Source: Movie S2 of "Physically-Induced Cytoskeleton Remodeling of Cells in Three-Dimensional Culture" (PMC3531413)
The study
The authors mix chicken embryo fibroblasts with type I rat tail collagen, culture the mix for three days as ring-shaped engineered tissues, mount the rings on a custom stretcher over a confocal microscope, and film the actin cytoskeleton of single cells before and after the tissue is stretched and held at fixed length.

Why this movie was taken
It shows a cell before mechanical stretch, as part of the description of unstretched cells. Only 5–10% of the cells were transfected with mCherry-LifeAct (red), a reporter that binds F-actin, so unlabelled neighbours and the collagen are not visible. No drug treatment is mentioned for this movie. Single panel, 8 frames. The general protocol was a confocal stack through the cell thickness every 5 min with a 20X long working distance objective, tissue kept at 37°C; the interval for this particular movie is not stated separately. No clock or scale bar is visible in the frames supplied.

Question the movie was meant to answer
What do the shape and F-actin distribution of a fibroblast in a 3D tissue look like over time when no stretch has been applied?

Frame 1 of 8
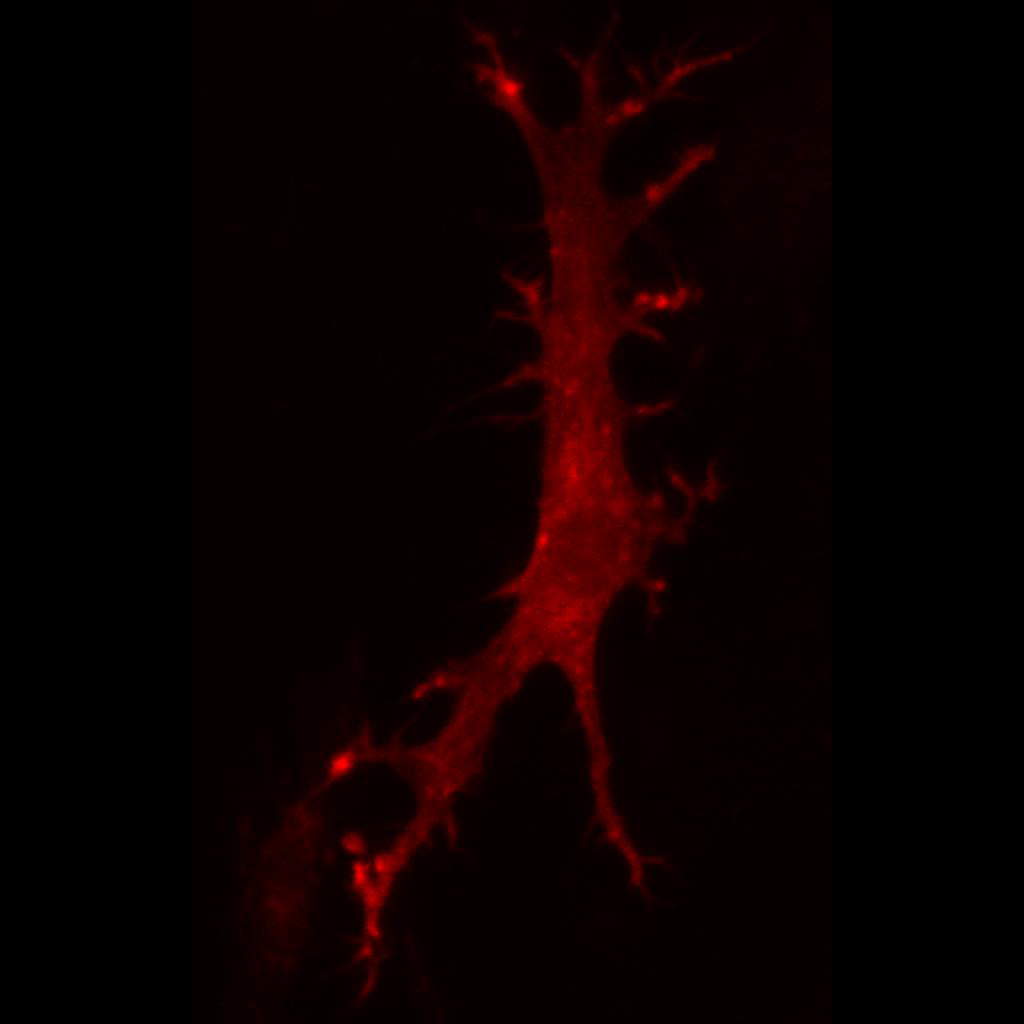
This chick embryo fibroblast has spent about three days inside a collagen gel that it and its neighbours hold under tension. Actin polymerisation pushes out its processes, integrin adhesions are known to couple them to collagen fibrils, and myosin II pulls on that actin to tension the matrix. LifeAct reports where F-actin is dense, though unbound reporter in thick cytoplasm adds a diffuse signal. The movie asks how stable this architecture is without stretch, the baseline against which a stretched cell can be judged.

At present the cell is elongated and polarised, with a spindle-like body that divides into two long processes at one end and several branches at the other. F-actin is concentrated in the branch tips and in short, forked side protrusions along the flanks, which are probably sites where the cell probes or grips collagen fibrils; neither collagen nor adhesions are labelled, so that remains a guess. The body holds a weaker, punctate signal without obvious thick stress fibres, although fine bundles could escape a 20X objective. A dimmer oval area in the widest part probably marks the nucleus, which excludes F-actin. One side branch ends in a dense actin spot beside a faint labelled structure, possibly a neighbouring cell out of focus.

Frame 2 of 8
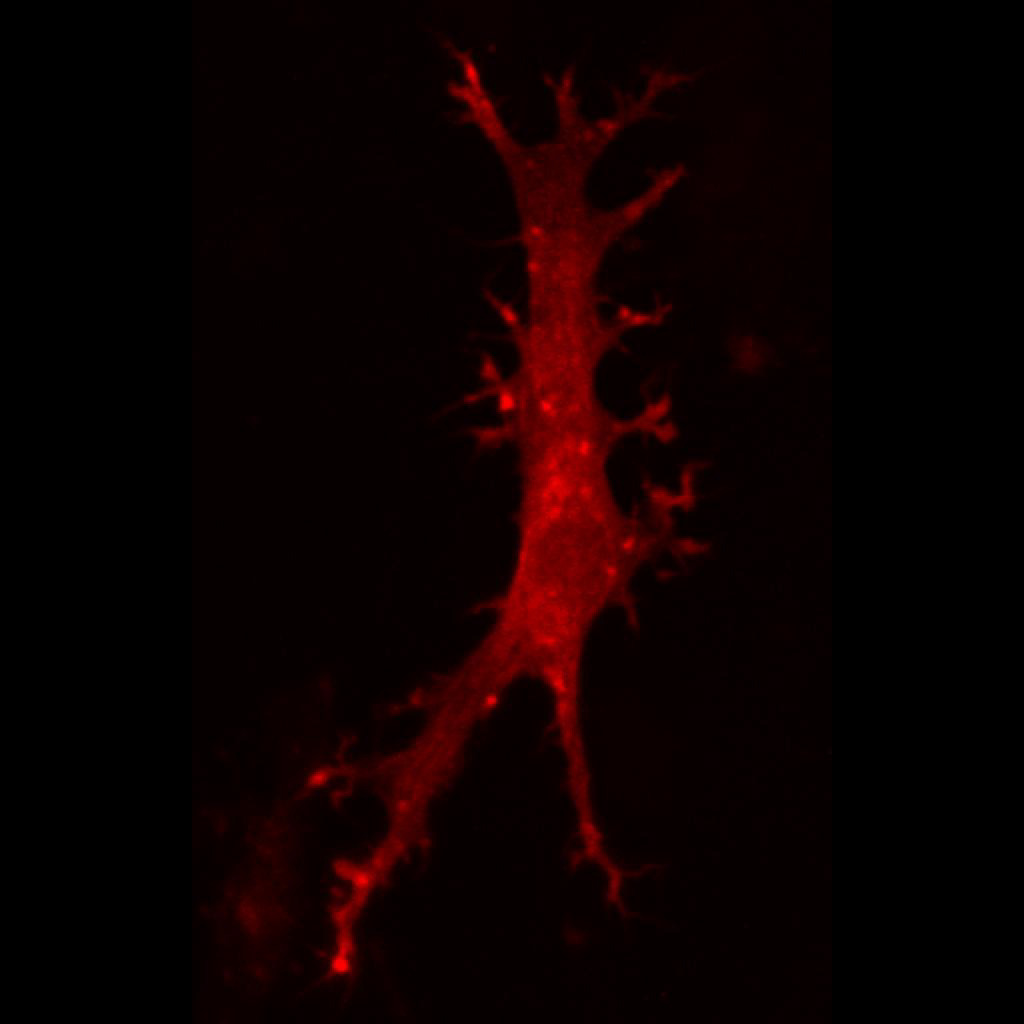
The fibroblast keeps its architecture while rebuilding the actin at its edges, which suggests two levels of stability: a persistent set of main processes and a fast-turning set of small protrusions. Both long processes and the branched opposite end remain, and the whole cell and its faint neighbour have shifted in the same direction, so this is mostly tissue or stage drift rather than migration.

On the flanks, a single thin protrusion between the nucleus and the branched end now carries two dense actin lobes, and fine extensions on the opposite side have gained compact F-actin clumps. Elsewhere, the dense spot in one end branch has spread along that branch, while the thicker long process has gained a focus at its end and withdrawn the fine thread beyond it. Local Arp2/3 or formin-driven assembly, balanced by cofilin disassembly, would probably explain such redistribution. LifeAct signal in the body rises by about a third and its puncta stand out more. These may be cortical or vesicle-associated actin, but neither the thin process nor the neighbour brightens, so the body may simply have come better into focus.

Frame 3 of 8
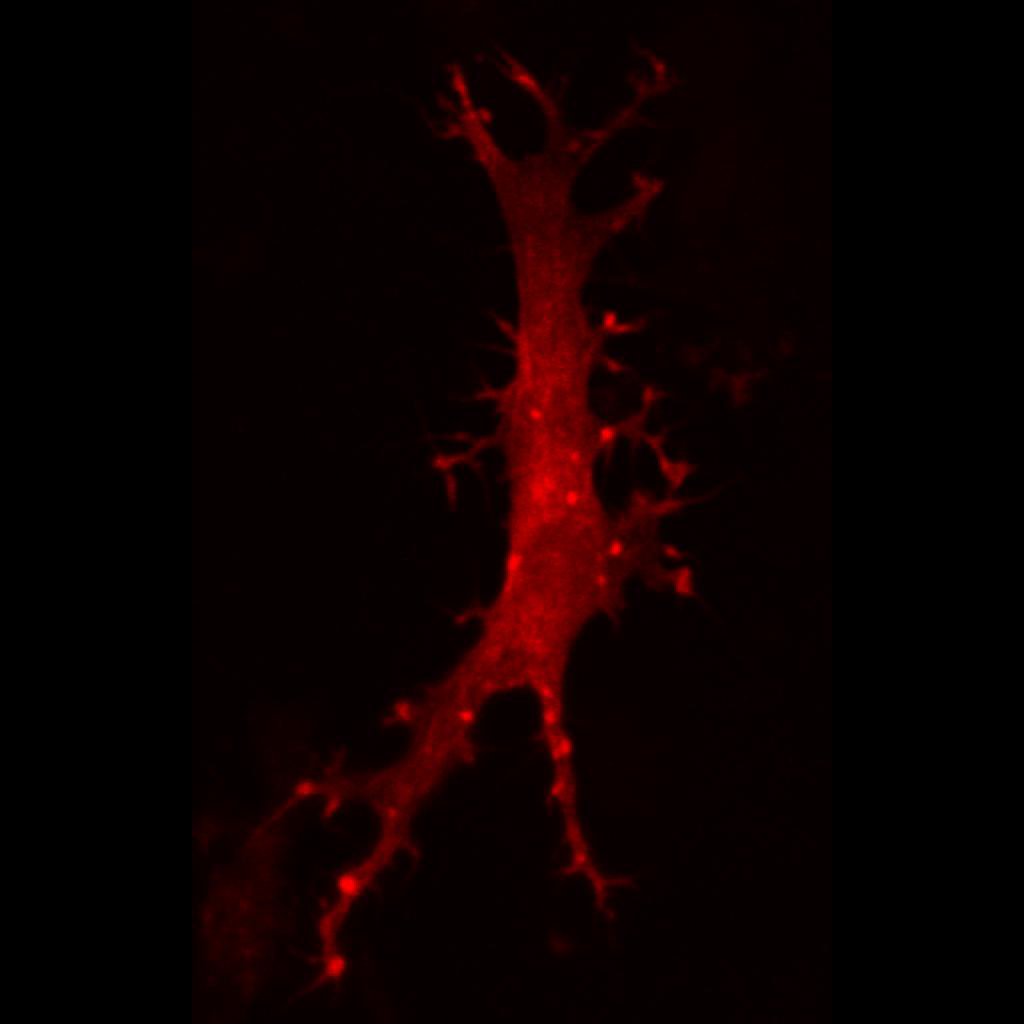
The fibroblast keeps remodelling its flanks while the body and main processes hold, so the two levels of stability persist. The protrusion that carried two lobes has lengthened and branched, with dense F-actin at its base and far end. On the opposite flank, a compact clump near the body has given way to a longer forked extension. One end branch has lengthened and bent while another has shortened by about a tenth. This looks like protrusions growing and being replaced, probably as the cell samples new collagen contacts.

In the thick process, irregular clumps have condensed into a round focus behind the one at the tip. Its side branch still sends a fine thread toward the faint neighbour, as it did from the first frame. The thread could be a filopodium or a fibre left by retraction. New foci also line the thin process. They could be adhesions, contracting actin or membrane folds. Several body-edge puncta persist, including those beside the nucleus and near the fork, so they are unlikely to be just focus flicker. Faint lengthwise streaks in the body hint at fine bundles.

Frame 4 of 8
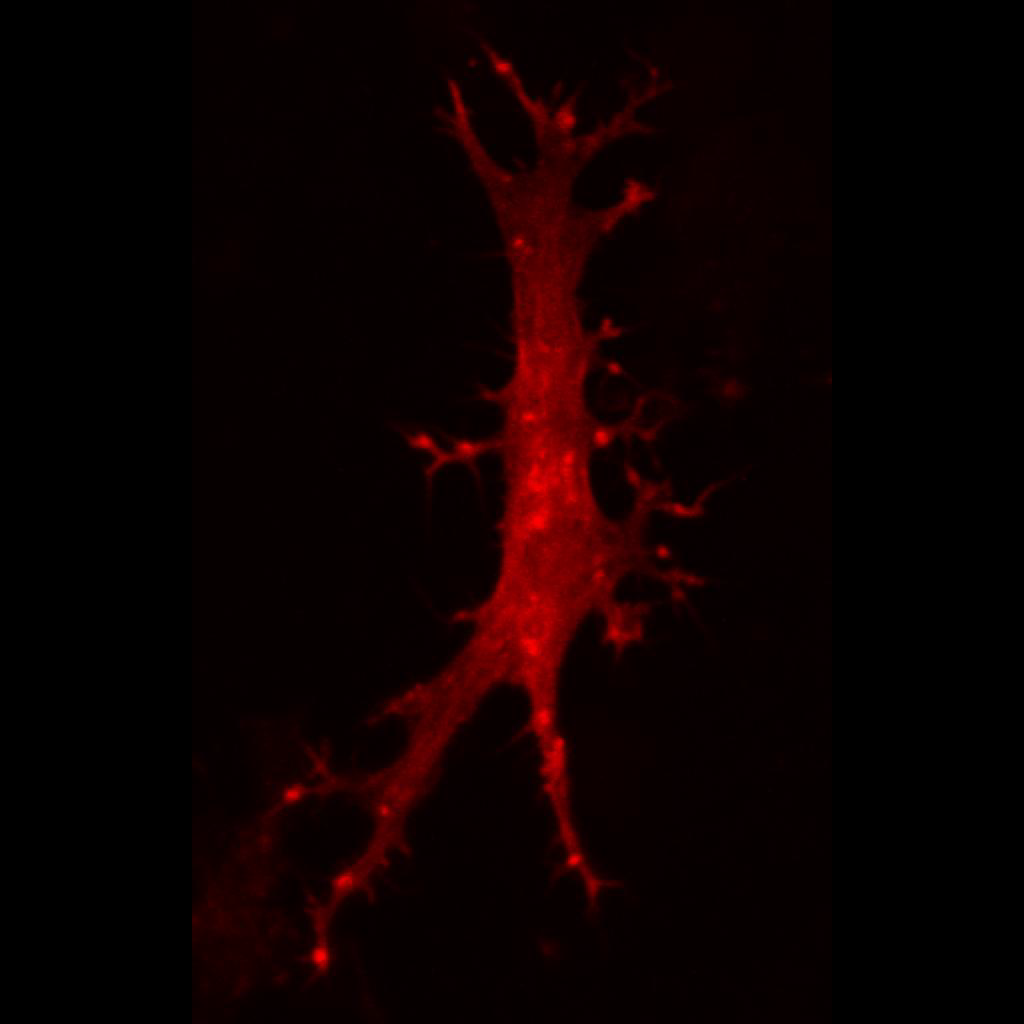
The fibroblast has turned over much of the actin on its flanks while keeping its long processes and overall outline, so protrusion turnover continues with little net change of cell shape beyond further shortening of one end branch. Beside the nucleus, a short fringe has grown into a broader, claw-like protrusion with F-actin at its corners, probably from Arp2/3-driven branching. The neighbouring branched arm, toward the branched end of the cell, has thinned and lost its dense far end but keeps the focus at its base. The opposite forked extension persists, now carrying two compact foci and fine trailing threads.

The puncta differ in lifetime. One beside the nucleus and two in the body toward the branched end stay in place, whereas another beside the nucleus and the one at the root of the thick process disappear, and the one across the nucleus weakens. Some are therefore transient assemblies, unless they have left focus, while others are held for longer. The distal foci of the thick process also remain, possibly because attachments or folds there last longer. Lengthwise streaks are clearer in the thick process and toward the branched end, which strengthens the case for fine bundles aligned with the cell axis, though thick stress fibres still are not resolved.

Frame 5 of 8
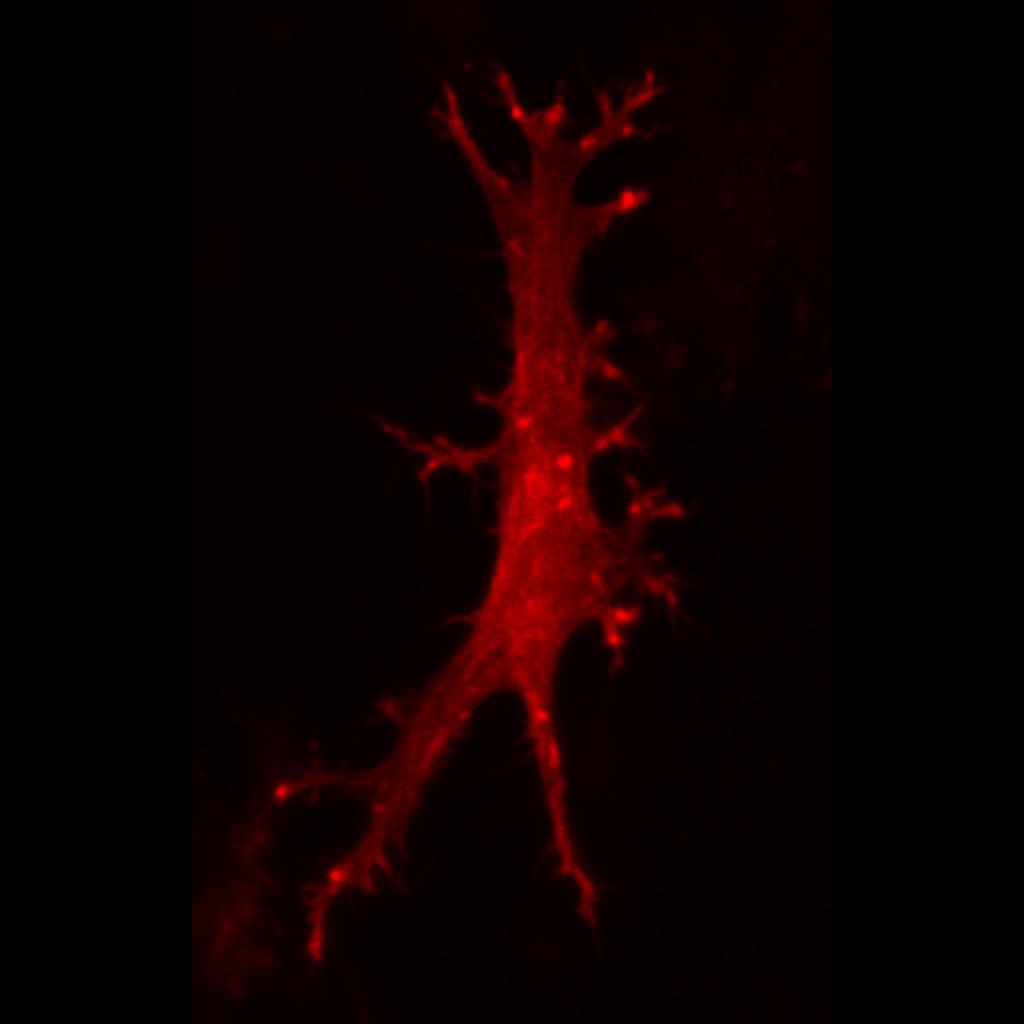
The fibroblast again recycles actin in its small protrusions while its axial form holds. The claw-like protrusion beside the nucleus has collapsed into a narrow stalk with two dense foci, as expected if its branched actin were disassembled or drawn together by myosin II. On the opposite flank, the forked extension has done the reverse, losing both compact foci as its F-actin spreads through a branched arm with a longer tip. There, foci disperse without the protrusion retracting, so they are poor evidence of lasting anchorage.

The thick process behaves differently: the focus at its very tip has spread out and the process has shortened, its outer part by about 7%, while the thin process has not. Loss of a tip attachment under myosin II tension would fit, but so would simple disassembly. Its foci on the side branch and near the end persist, although the fine thread from the side branch toward the neighbour has faded. Many body puncta have faded too, but the two compact foci toward the branched end remain. Fine streaks now run through the fork into both long processes. These are probably thin, axis-aligned bundles carrying tension between body and processes, although a small focus shift could also make them clearer.

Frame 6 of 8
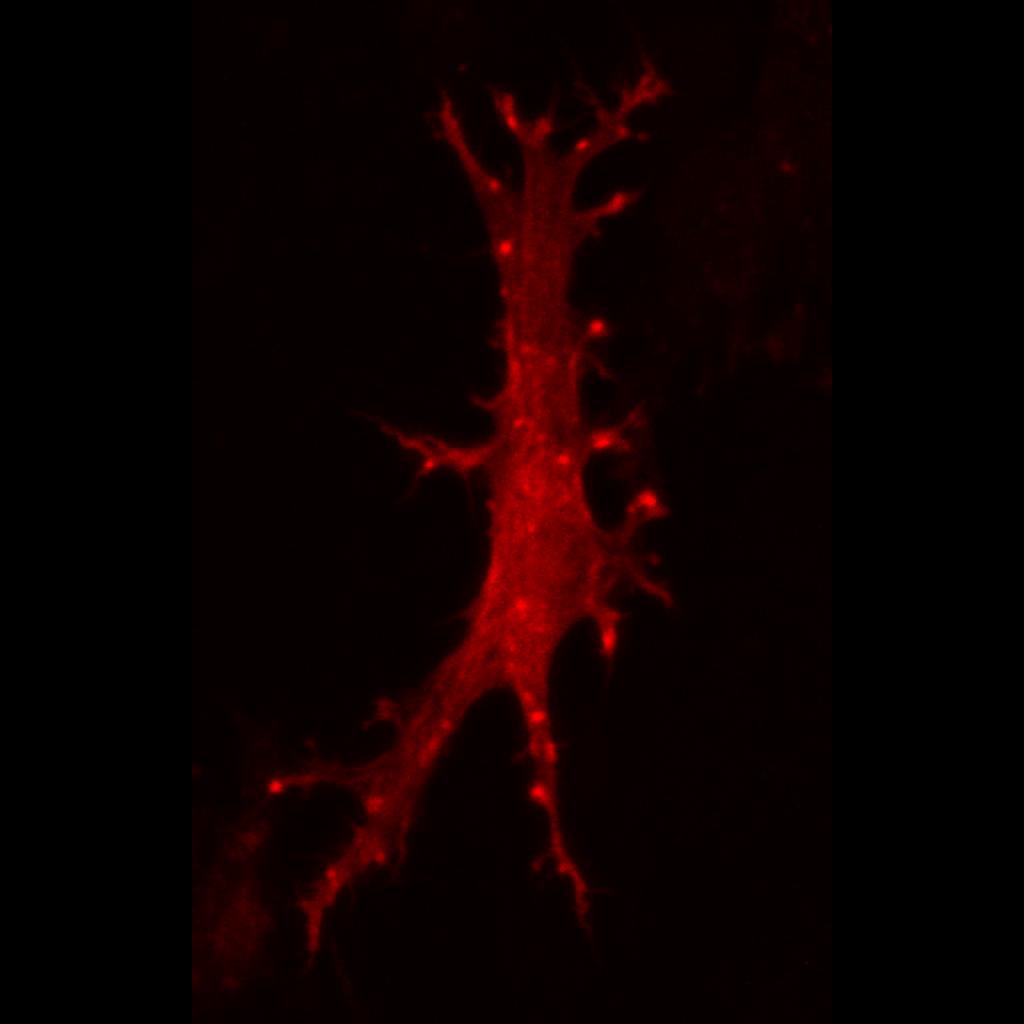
The fibroblast now gathers F-actin on its nuclear flank into fewer, denser foci, the opposite of the dispersal seen earlier on the other side, so each protrusion seems to cycle independently. The former claw's two foci give way to one elongated focus near its tip, the multi-branched neighbour condenses into a hooked end, and a protrusion further along becomes a round focus on a thin stalk. Myosin II pulling branched actin together, or loss of side branches with fresh assembly at the tip, would both fit; without a myosin or adhesion marker they cannot be separated.

Elsewhere, F-actin builds foci along the thin process and at the root of an end branch, while the focus near the thick process's end weakens. Other foci stay at the same sites for several frames: the side-branch tip, two in the body, one at the base of a nuclear-flank arm and one near the root of the thin process. The cell thus holds some F-actin sites much longer than others, both at tips and well away from them. Lengthwise streaks now show clearly toward the branched end, supporting fine axial bundles along much of the cell, and its long processes change little in this interval.

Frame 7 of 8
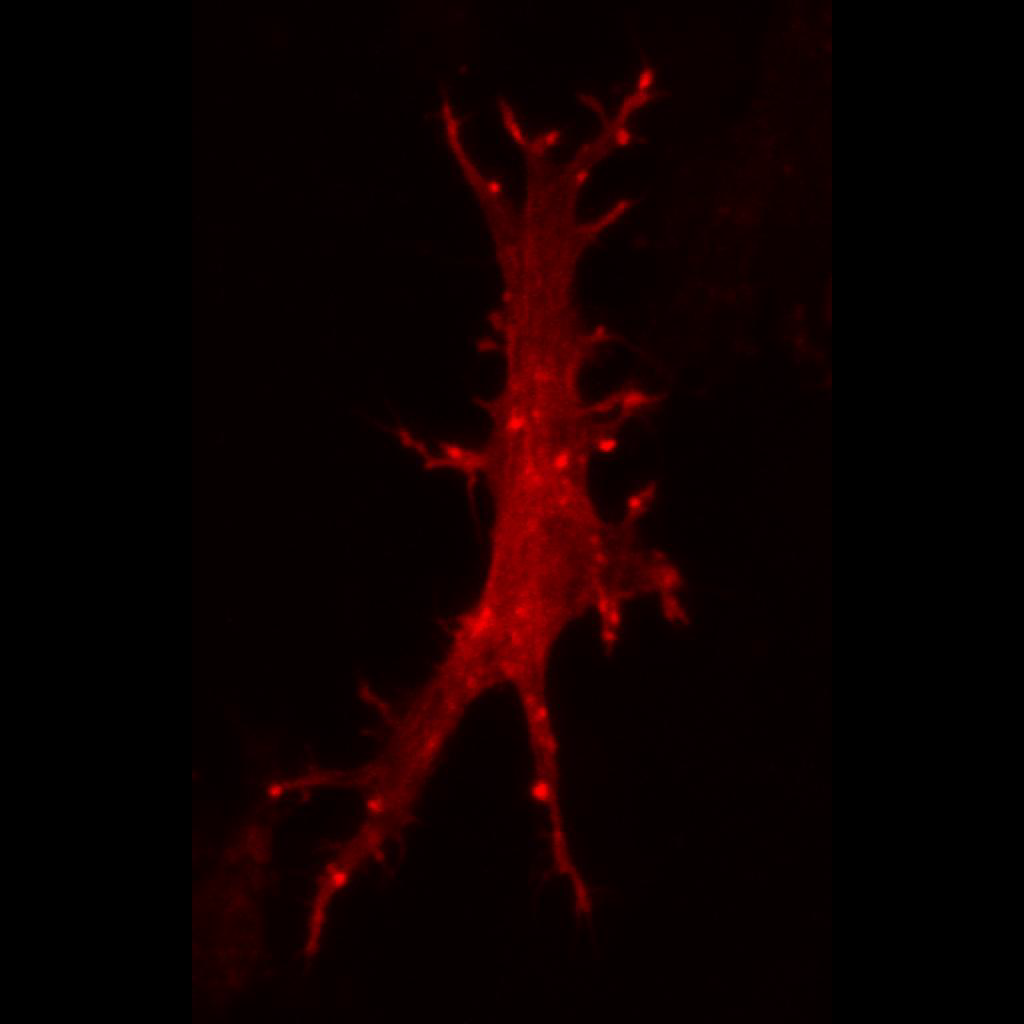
The fibroblast reverses part of the condensation on its nuclear flank, supporting independent cycling of its protrusions. The former claw's elongated focus breaks into smaller beads, and the slender arm beside it becomes a faint, broad web with F-actin at its outer edge. Arp2/3-driven spreading of a thin sheet would fit, as would several arms overlapping in projection. The hooked end shrinks to one focus with a short tip. Further along, the round focus on its stalk disperses while a longer arm with a dense focus extends nearby, either newly grown or a redirected older branch.

The dim nuclear area, which once spanned most of the body, now lies mainly on the side facing this flank, with denser lengthwise F-actin beside it. The nucleus may have shifted or turned, or axial actin may now overlie part of it. On the opposite flank, the forked extension loses distal signal and gains a focus nearer its base, and F-actin thickens at the root of the thick process. That process's distal focus is strong again, so its earlier weakening was not permanent loss; such sites may reassemble actin repeatedly. The body and long processes still hold.

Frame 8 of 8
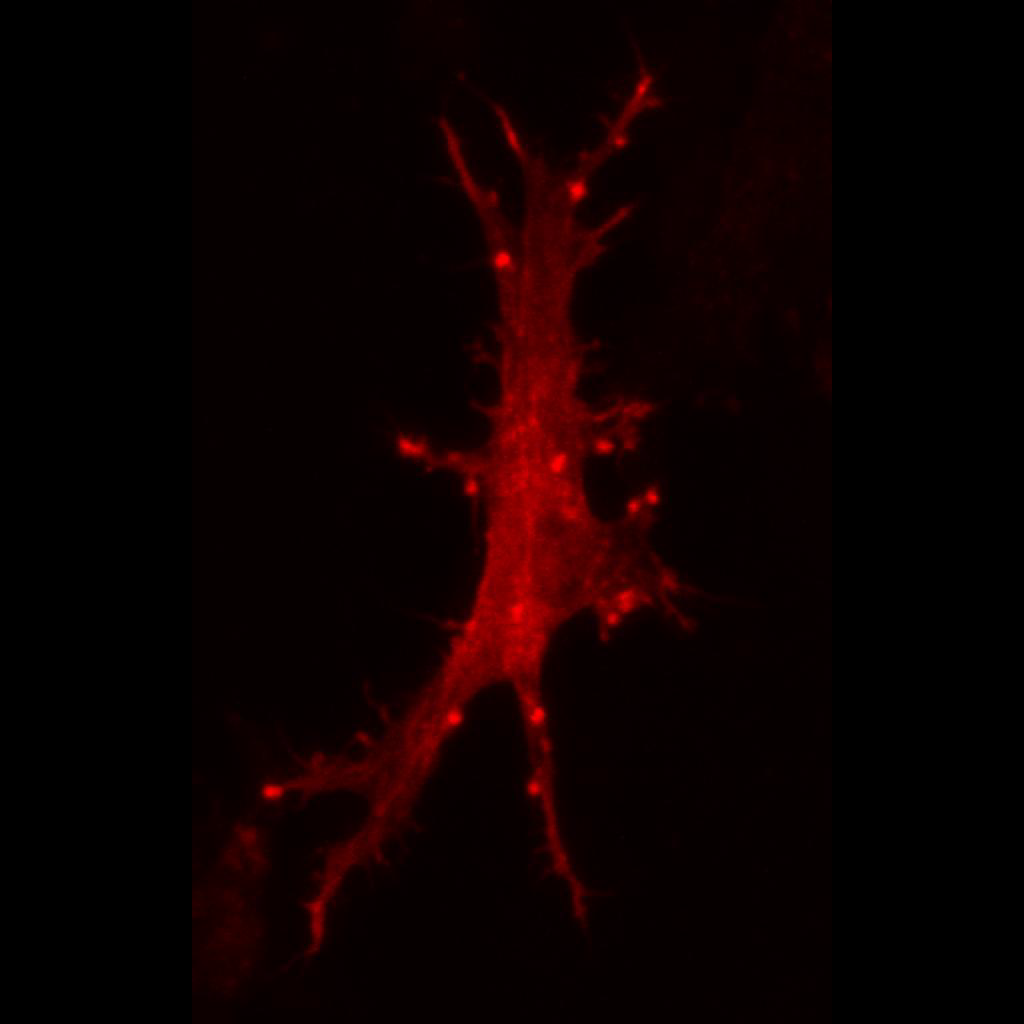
The fibroblast ends the movie still redistributing F-actin locally while keeping its elongated form. On the nuclear flank, the faint web persists and now joins the body across a wider base, with foci along its lower margin and fine threads beyond its outer edge. This favours a thin actin-filled sheet over arms that merely overlap, probably Arp2/3-driven with filopodia at its rim. On the opposite flank, F-actin shifts from near the base of the forked extension to its tip.

The thick process loses its distal focus again and gains one near the fork. One end branch loses a focus and gains one nearer the body, but at a site that held a focus two frames earlier, so repeated assembly at a fixed site is more likely than that focus flowing inward. In another end branch the root focus grows and lies slightly nearer the body, where inward flow would still fit. The side-branch tip, a body focus and two thin-process foci hold.

In this one cell, then, the unstretched state is a steady axis with fine lengthwise bundles and constantly remodelled edges. Yet the thick process is roughly 10–20% shorter than at the start, the range depending on whether its faint tip counts, while the thin one is nearly unchanged. Fluctuating foci or modest shortening of one process alone would therefore be weak evidence of a stretch response.

